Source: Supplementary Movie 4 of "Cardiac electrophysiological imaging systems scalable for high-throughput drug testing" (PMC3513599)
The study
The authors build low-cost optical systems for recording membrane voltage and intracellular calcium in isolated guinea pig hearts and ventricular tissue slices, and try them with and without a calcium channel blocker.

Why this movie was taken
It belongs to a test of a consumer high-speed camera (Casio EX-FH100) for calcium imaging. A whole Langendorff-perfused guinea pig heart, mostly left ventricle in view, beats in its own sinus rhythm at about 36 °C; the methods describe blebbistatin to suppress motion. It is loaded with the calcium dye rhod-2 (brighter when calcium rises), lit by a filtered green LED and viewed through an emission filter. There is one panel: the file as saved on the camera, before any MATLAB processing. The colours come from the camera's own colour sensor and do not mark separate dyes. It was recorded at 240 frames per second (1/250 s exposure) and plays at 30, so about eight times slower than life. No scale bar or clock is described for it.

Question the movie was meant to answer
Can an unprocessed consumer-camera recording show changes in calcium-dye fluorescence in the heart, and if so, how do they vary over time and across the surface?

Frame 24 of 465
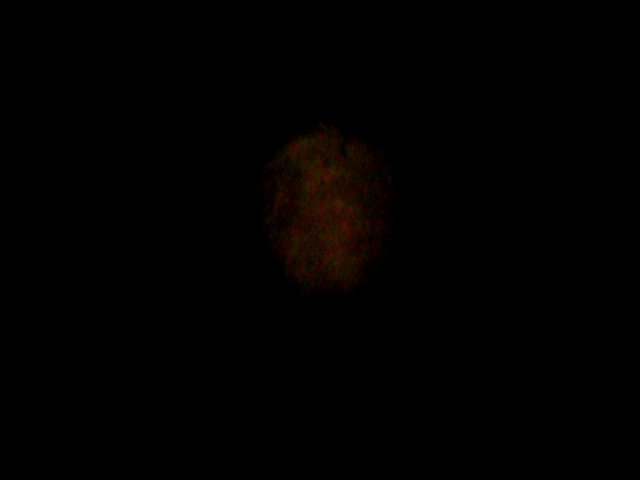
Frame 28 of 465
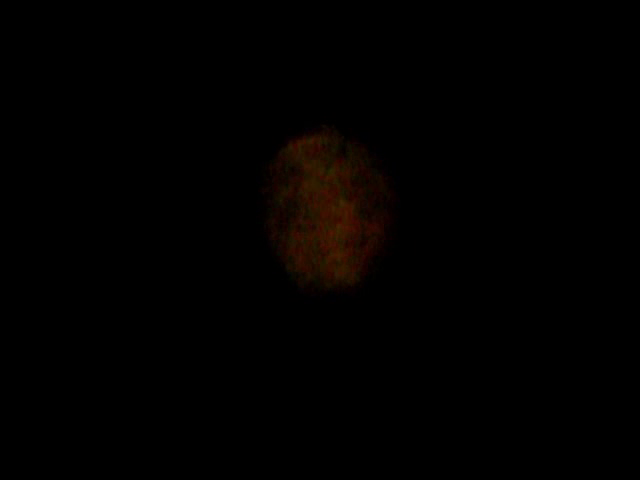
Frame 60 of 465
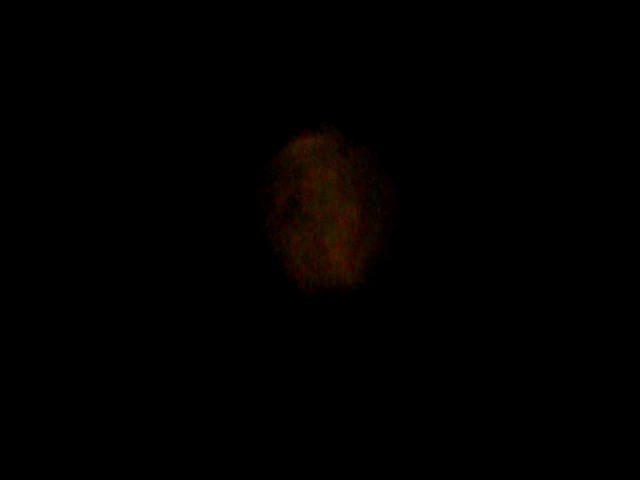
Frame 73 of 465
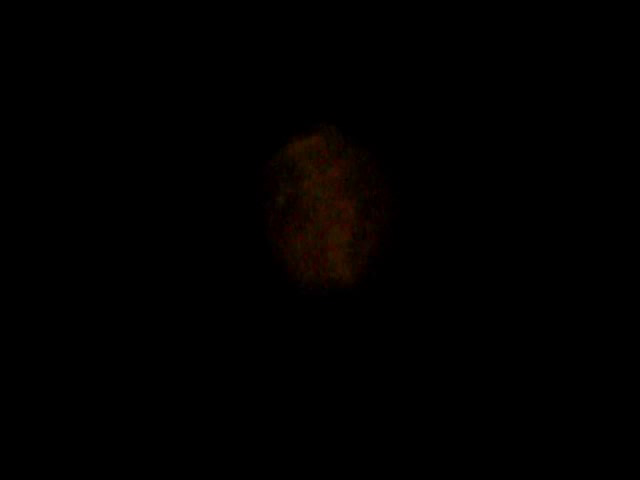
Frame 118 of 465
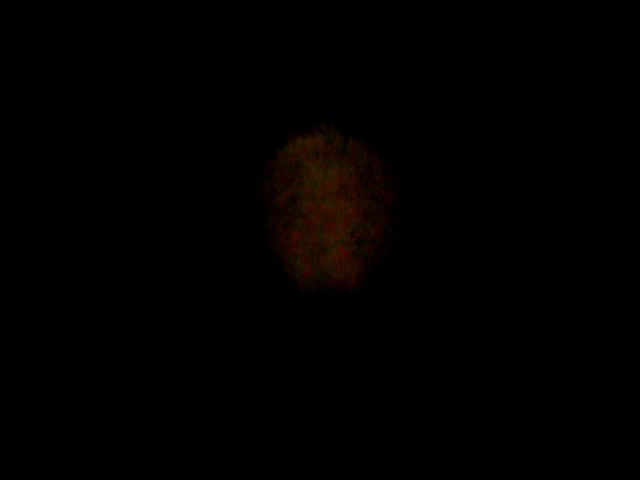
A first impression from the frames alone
The raw, untriggered recording resolves a probable atrial-then-ventricular calcium sequence on all five beats. In the frames, the lobe brightens while the ventricle is still at its diastolic level (about frames 12-13, 105, 198, 291 and 385). The notes put each ventricular rise 43-47 ms later. The two regions change in opposite directions during each ventricular upstroke, so exposure or lamp fluctuation cannot be the cause. Established physiology makes atrioventricular conduction the natural explanation. Calling the lobe an atrial appendage is an inference from its position, lead and short transient. The background describes mostly left ventricle in view, so an optical surrogate of the atrioventricular interval from one consumer camera is an unadvertised and useful readout, for example for drugs that slow the node.

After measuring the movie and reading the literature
Upper chamber's calcium rises before the ventricle's
In this raw consumer-camera film of one guinea pig heart, a small lobe at the top right, almost certainly part of an atrium, lights up about 11 frames before the ventricle on all five beats, as in a normal heartbeat; the paper's own colour maps already show this without naming it.

Two tests that the claim needs could not be run: no electrogram accompanies the film, and no drug was given to slow the node. What follows is optical evidence only.

The observation is right. In this dim raw film of one heart, a lobe beyond the cleft at the top right brightens while the ventricle is at its resting level, on 5 of 5 beats. Onsets are frames 13, 106, 199, 292 and 386; the ventricle follows at 23, 116, 209, 303 and 396. The lobe's signal roughly doubles, and 47 (overlapping) control patches show nothing comparable. The half-rise lead is 10.9 frames, SD 0.23. The lobe's transient is about half as long. It declines over the ventricular upstroke as a whole on all five beats, but over the steepest seven frames on only three; on two it is flat or slightly rising.

The interpretation holds, mainly through other movies. In one apex-paced heart, a lobe in the same position fires every 64 frames (6 beats) while the ventricle fires every 40 (9 beats), drifting through all phases. Paced ventricular muscle would not keep a slower rhythm; an atrium on its own sinus node would. In Movie 1, one beat on the other camera system, the upper region leads by 12 data frames in both voltage and calcium, so the lead looks electrical. I put atrium at about 96 %. Which atrium, and how much delay is nodal, is inferred.

The 43-47 ms figure needs correcting. The paced companion has 40 frames per beat at a stated 5 Hz, that is 200 per second, whereas its processed version has 48. A step test shows a five-frame pattern, clear there and only suggestive here. The raw films have probably lost one frame in six, making the lead nearer 55 than 45 ms. Movie 3, of the same heart, gives 58-67 ms after smoothing, and Fig. 4b's beats do not match this clip exactly, so milliseconds remain uncertain. The interval is calcium to calcium and is not a PR interval.

Novelty is low. Fig. 4c and Movie 3 already show the lobe first, described only as whole-heart wave spread in sinus rhythm; I found no named atrium or interval. Optical AV delay, including from calcium, is established (PMC10969970), and optical ventricular activation has tracked AV slowing (PMC4070392). What remains is a practical aside: a pocket camera resolves normal atrioventricular order, and a paced film shows unmentioned dissociation. Whether the interval would follow drugs is untested.

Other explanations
1. Early-activated basal ventricle or outflow tract: about 2 %. For: lies at the base; no electrogram in this heart. Against: abrupt border and 45-55 ms gap with no wave joining the two regions, shorter transient, and the independent rhythm of the matching lobe in the paced heart (1 heart).
2. Lamp, exposure or compression artefact: under 1 %. Against: local to one region, 5 of 5 beats, repeated with a different camera. Dropped frames distort milliseconds, not order.
3. Motion of the appendage as the main cause: about 1-2 %. Blebbistatin was used, and voltage and calcium both show the lead in Movie 1. Motion was not measured separately here, so some contribution to amplitude is not excluded; it would still mark atrial activation.
4. Atrial tissue not conducting to the ventricle (coincidental timing): about 1-2 %. Against: SD 0.23 frames over five beats, unlike the drifting phases in Movie 6.

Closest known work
PMC3513599 (opened): same heart and recording; Fig. 4c and Movie 3 show the sequence; lacks the name and the interval.
Nearest independent paper, PMC10969970 (opened): zebrafish hearts imaged for voltage and calcium, AV delay taken as activation time between an atrial and a ventricular region, changed by stress and mutation. Same readout; differs in species and camera.
PMC4070392 (opened): Langendorff rabbit hearts, time from atrial pacing to optical ventricular activation, lengthened by acidosis. Differs in voltage dye and stimulus as reference.
PMC10154624 (opened): optical mapping of AV node delay in opened rabbit hearts.
PMC5327492 (opened): later low-cost cameras, atria outlined in pig hearts; no AV interval in the passages read.
PMC3167353 (opened): parent single-camera system, sinus maps.
PMC11427115 (not opened): optical mapping of the AV junction in chick hearts.
Left as new: only that this particular pocket-camera file yields the interval, and that the paced film shows unreported dissociation.

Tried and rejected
Duplicate or frozen frames: none. Chance bright patch: 47 overlapping control patches, none near the lobe's value. Wave direction inside the lobe: map spans about 1.3 frames, too little to claim. Taking 240 fps at face value: rejected on the paced companion's 40 frames per 5-Hz beat and the step test, though the step test in the main movie alone is only suggestive. Matching Fig. 4b to this clip: failed; its intervals (about 410-455 ms by eye) vary more than this clip's 92.2-94.5 frames. Published guinea pig PR value: searched, no usable number found, none cited. PMC3495582, a related paper by the group, is not in the open collection.

